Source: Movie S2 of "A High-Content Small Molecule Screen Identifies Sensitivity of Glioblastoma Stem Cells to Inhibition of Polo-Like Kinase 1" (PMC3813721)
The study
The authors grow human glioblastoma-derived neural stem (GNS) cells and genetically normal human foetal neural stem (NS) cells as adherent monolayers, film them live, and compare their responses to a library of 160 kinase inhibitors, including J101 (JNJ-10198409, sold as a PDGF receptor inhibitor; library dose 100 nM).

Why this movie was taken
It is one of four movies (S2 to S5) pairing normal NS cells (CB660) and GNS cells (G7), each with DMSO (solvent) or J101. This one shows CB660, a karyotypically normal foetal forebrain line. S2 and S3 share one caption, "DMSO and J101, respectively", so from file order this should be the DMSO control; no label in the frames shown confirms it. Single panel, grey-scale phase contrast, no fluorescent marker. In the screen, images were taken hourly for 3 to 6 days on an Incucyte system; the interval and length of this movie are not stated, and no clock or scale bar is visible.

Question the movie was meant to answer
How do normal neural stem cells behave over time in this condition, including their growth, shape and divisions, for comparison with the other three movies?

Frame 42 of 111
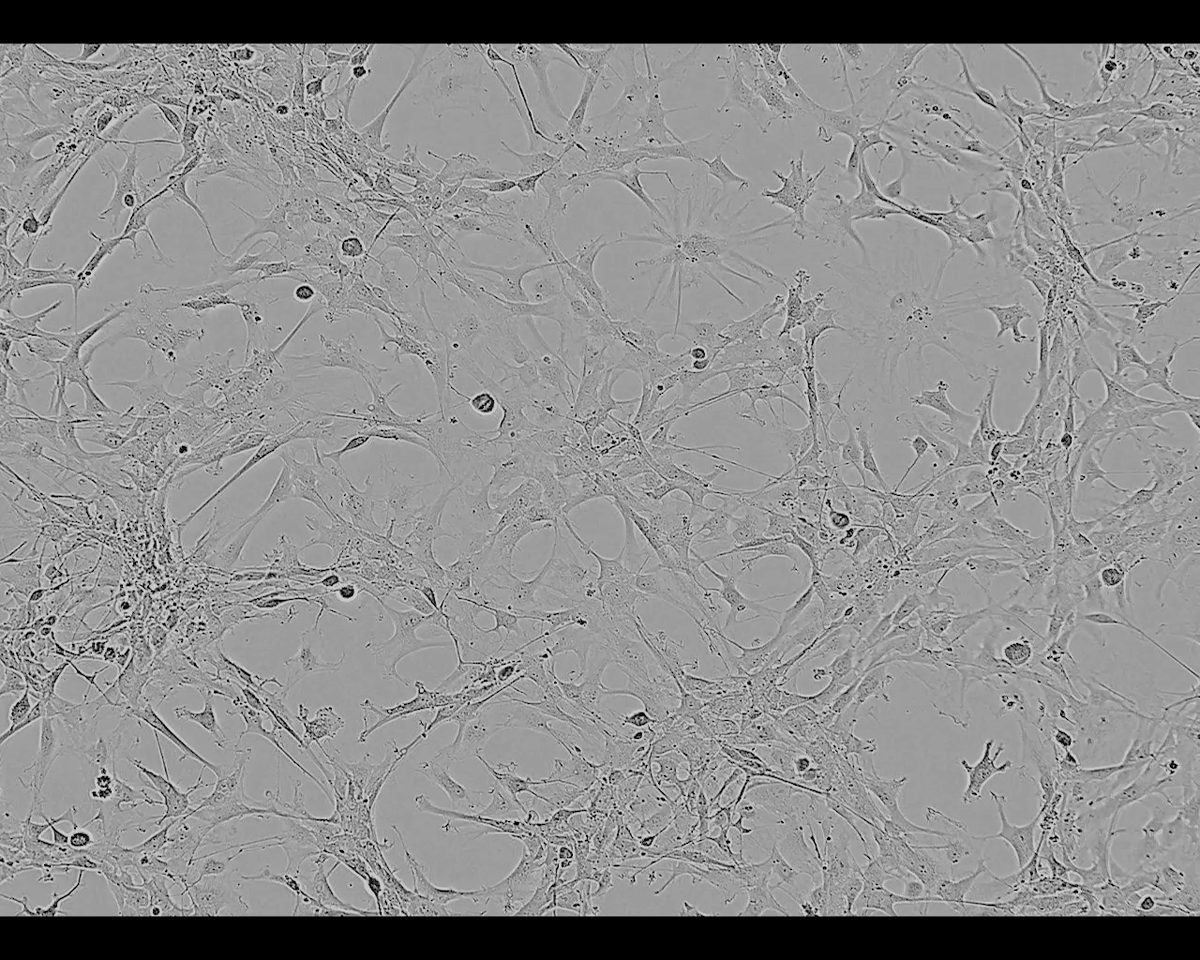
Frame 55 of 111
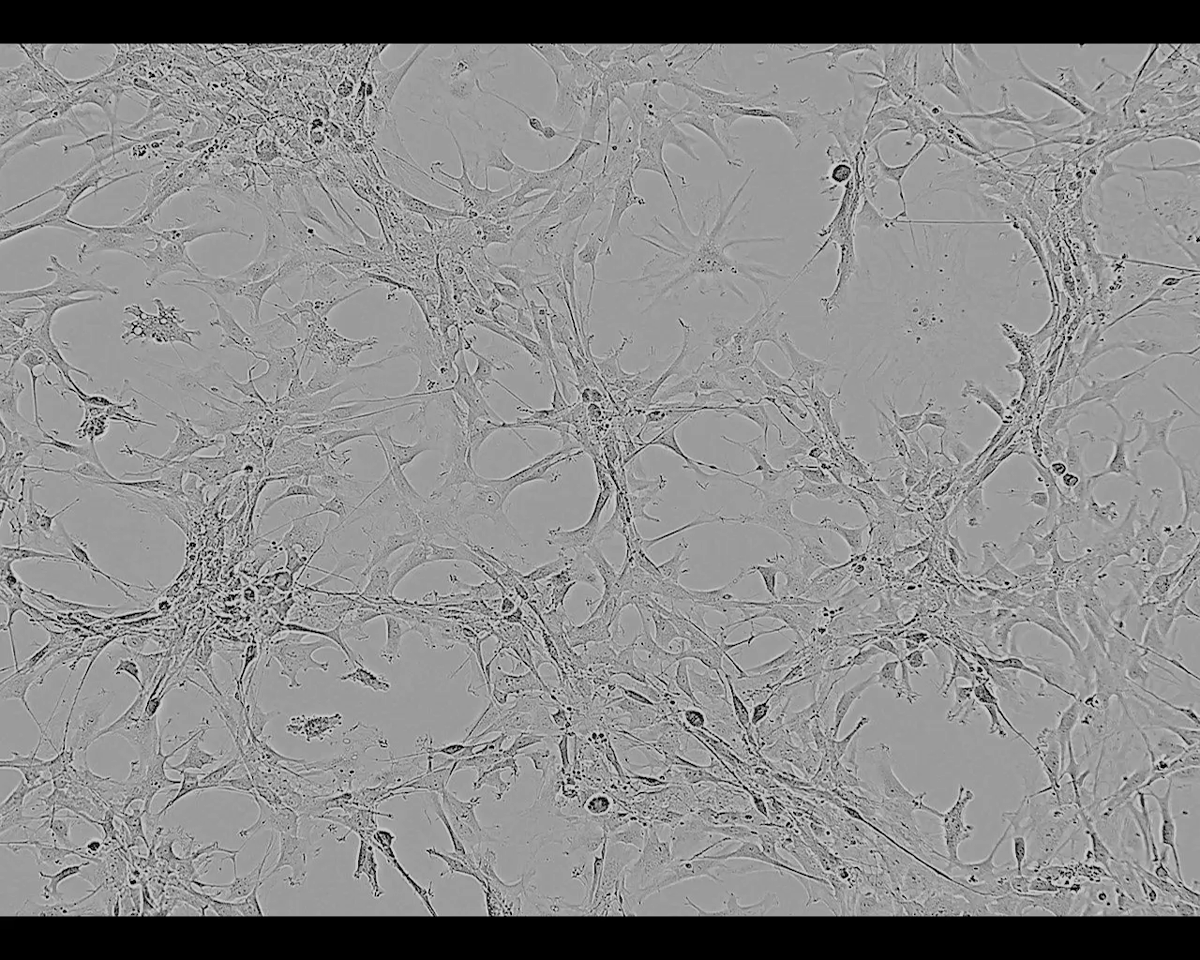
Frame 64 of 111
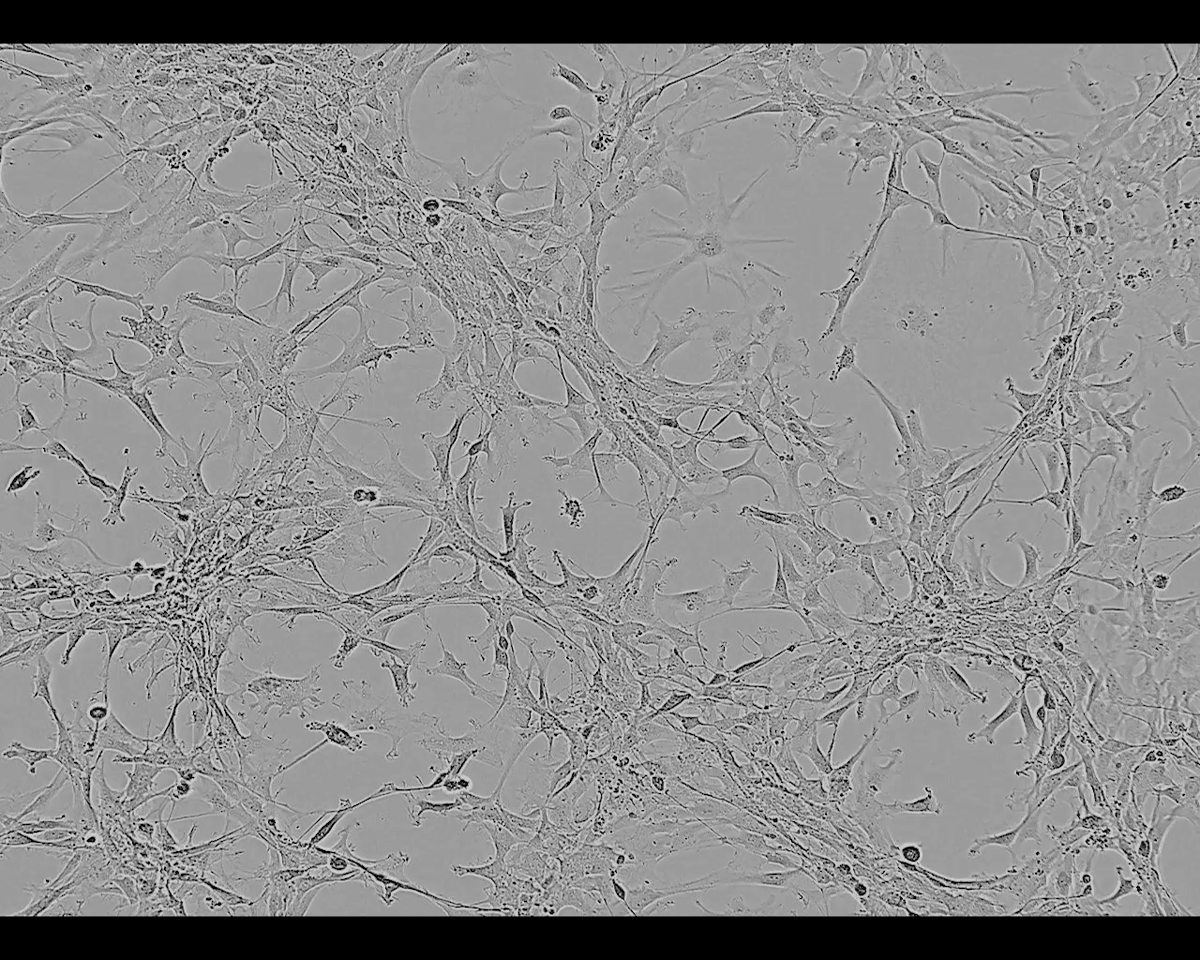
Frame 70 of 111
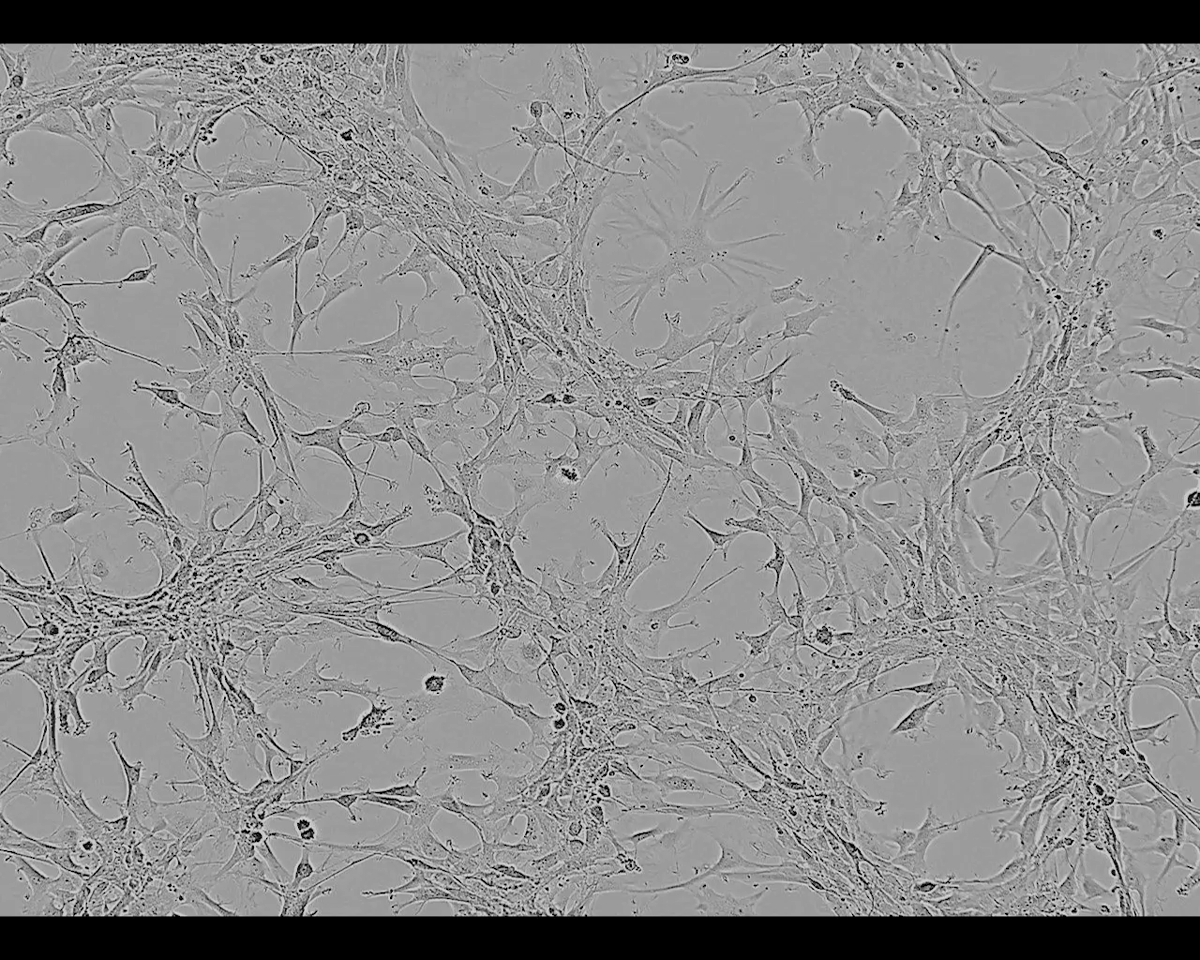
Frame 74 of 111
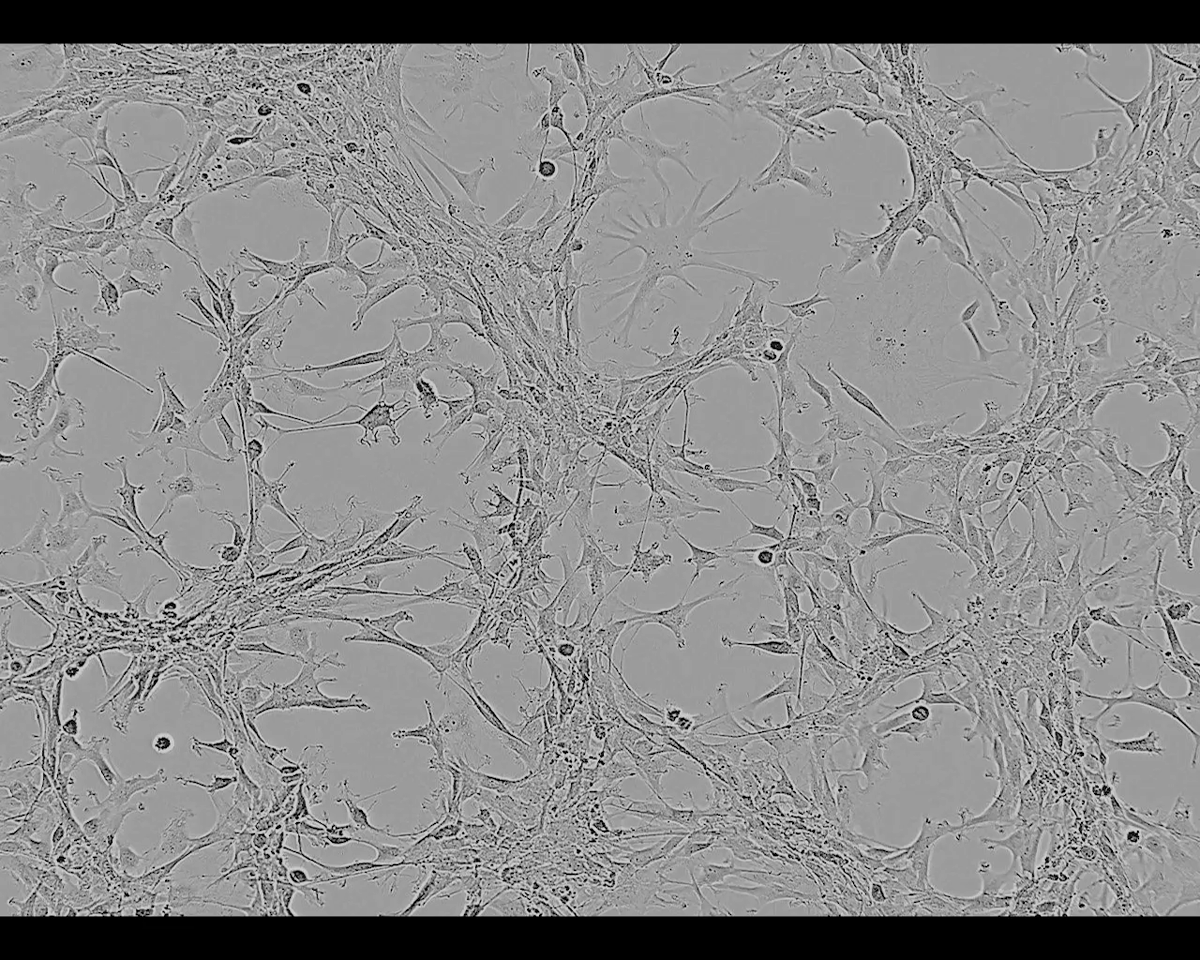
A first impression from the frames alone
Rare, immobile flat cells sit inside the rounded clearings, and cords curve around them as if these cells set the holes of the network. Seen: the upper-centre flat cell keeps its place while nearly all neighbours move. By frames 95-98 it sits like a wheel hub, with radial spikes, inside a ring of cells. A very thin flat cell also lies under the smooth arch of the left hub's cord at about frames 96-107. Inference: cords may be excluded from, or pinned around, a sparse second cell type, rather than holes opening at random. Contact repulsion, matrix modification or simple strong anchorage could each do this. The cells could be astrocyte-like, senescent or polyploid. With only two or three examples, chance remains possible.

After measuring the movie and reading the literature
Two flat cells sit in long-lived gaps
In one film of normal human neural stem cells, the two places that stay emptiest as the cells gather into cords each hold a very large flat cell that was there before the gap, but four other large flat cells that we followed do not fit, and a wider test found no sign that flat cells keep gaps open.

The claim that flat cells set the holes of the network needs four tests: do they precede the holes, do clearings with thin cells outlast bare ones, does it repeat, and does removing the cell close the hole. The first is met by A and B in S2. The second came out against it, the third failed, and the fourth cannot be done on film.

Start with what went against it. Taking every clear patch at frames 42-55 without regard to known cells, the amount of thin texture did not predict which stayed clear in S2 (36 patches, rank correlation with later filling +0.13), and in S3 patches with more thin texture filled more (42 patches, +0.39, P 0.010). The measure finds A and B but also counts ordinary thin cells, so it is a test of thin cells generally. Of six large flat cells followed by eye in the two normal-cell films, four do not fit: the left-arch cell came after its arch, the S3 giant was buried by cords, the S3 hub left and its site stayed clear, and the S3 top cell entered open ground. Three of three persistent glioblastoma-cell clearings inspected were bare.

What remains is striking but small. Two of the six, A and B, were flat before the network formed, and the two emptiest places in S2 from frame 41 on lie beside their mean positions. Sites equally sparse at the start all ended fuller. Yet A and B are neighbours in one field, so the ranks are not independent evidence. They also wander tens of pixels, so 'immobile' is wrong, slender cells cross B, and some patches near them partly fill.

The likeliest reading is that contraction into cords opens the gaps, and cells with room stay or become flat; in S2 two such cells lay in the longest-lived open ground. A local bias of cord-forming cells against certain giant flat cells is not excluded. Cause, mechanism and identity (senescent, astrocyte-like, polyploid) are untested.

The passages of the paper that were read say nothing of it, and Figures 1, 2, 3, 5, 6, S1 and S2 do not analyse it, although 1F and S2 show clearings. The nearest opened work is Schwann cells clustering away from meningeal cells; Eph/ephrin sorting offers a possible mechanism. What is new is a description of two cells. A blind early census across many wells, followed by ablation, would decide it.

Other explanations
1. Local bias: cord-forming cells tend to stay off certain giant flat cells (repulsion, poor adhesion to their upper surface, or occupied substrate). About 20%. For: A and B, 2 of 6 cells followed; the bare S2 clearing at (882,700) refilled from 0.002 to 0.276. Against: a check in S2 and S3; S3 giant buried; cells cross B; discs near the A/B clearings also partly filled by frames 85-98, e.g. (928,242) 0.004 to 0.226 and (739,88) 0.033 to 0.137.
2. Local substrate flaw. About 4%. For: S3 hub site stays clear without its cell. Against: other cells occupied A's area in early frames and A and B spread there.
3. Artefact (duplicate frames, jitter). Under 1% for the existence of the cells and clearings.
4. Flat cells set the network's holes in general (the first reader's inference): under 3%; bare clearings exist in S2 and G7.

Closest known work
Nearest opened: PMC4196904 (keyword passages): Schwann cells cluster and barely intermingle with meningeal cells; neuropilin-2 in the Schwann cells is involved and a soluble meningeal factor indicated. Same: moving cells pack together and keep off another cell type. Different: two mixed types, not flat cells within one neural stem cell line.
PMC5550979 (opened, keyword passages): EphB2/ephrinB1 repulsion with N-cadherin cohesion segregates HEK293 populations. Same: a possible mechanism. Different: engineered lines.
Not opened, abstracts only: PMC5368970, PMC7347021 (astrocyte-Schwann boundary); PMC7593581 (neural progenitor rosettes); PMC11923915 (neural progenitors as active nematics).
Left as new: only the description of two giant flat cells in the longest-lived gaps of one CB660 field; segregation itself is not demonstrated. Searches reach open titles and abstracts only.

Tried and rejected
Thin texture as predictor of lasting clearings: no relation in S2 or S5, opposite sign in S3. Immobility: rejected. Relative speed: not measurable here. Left-arch cell as cause: rejected, arch first. Flat cells necessary: rejected. Absolute exclusion: rejected. Early sparseness as full explanation of A and B: not supported. Not runnable: a specific blind census of giant flat cells (many cells are flat at frame 16, checks, and outlines do not segment), replicate DMSO wells, markers, ablation.

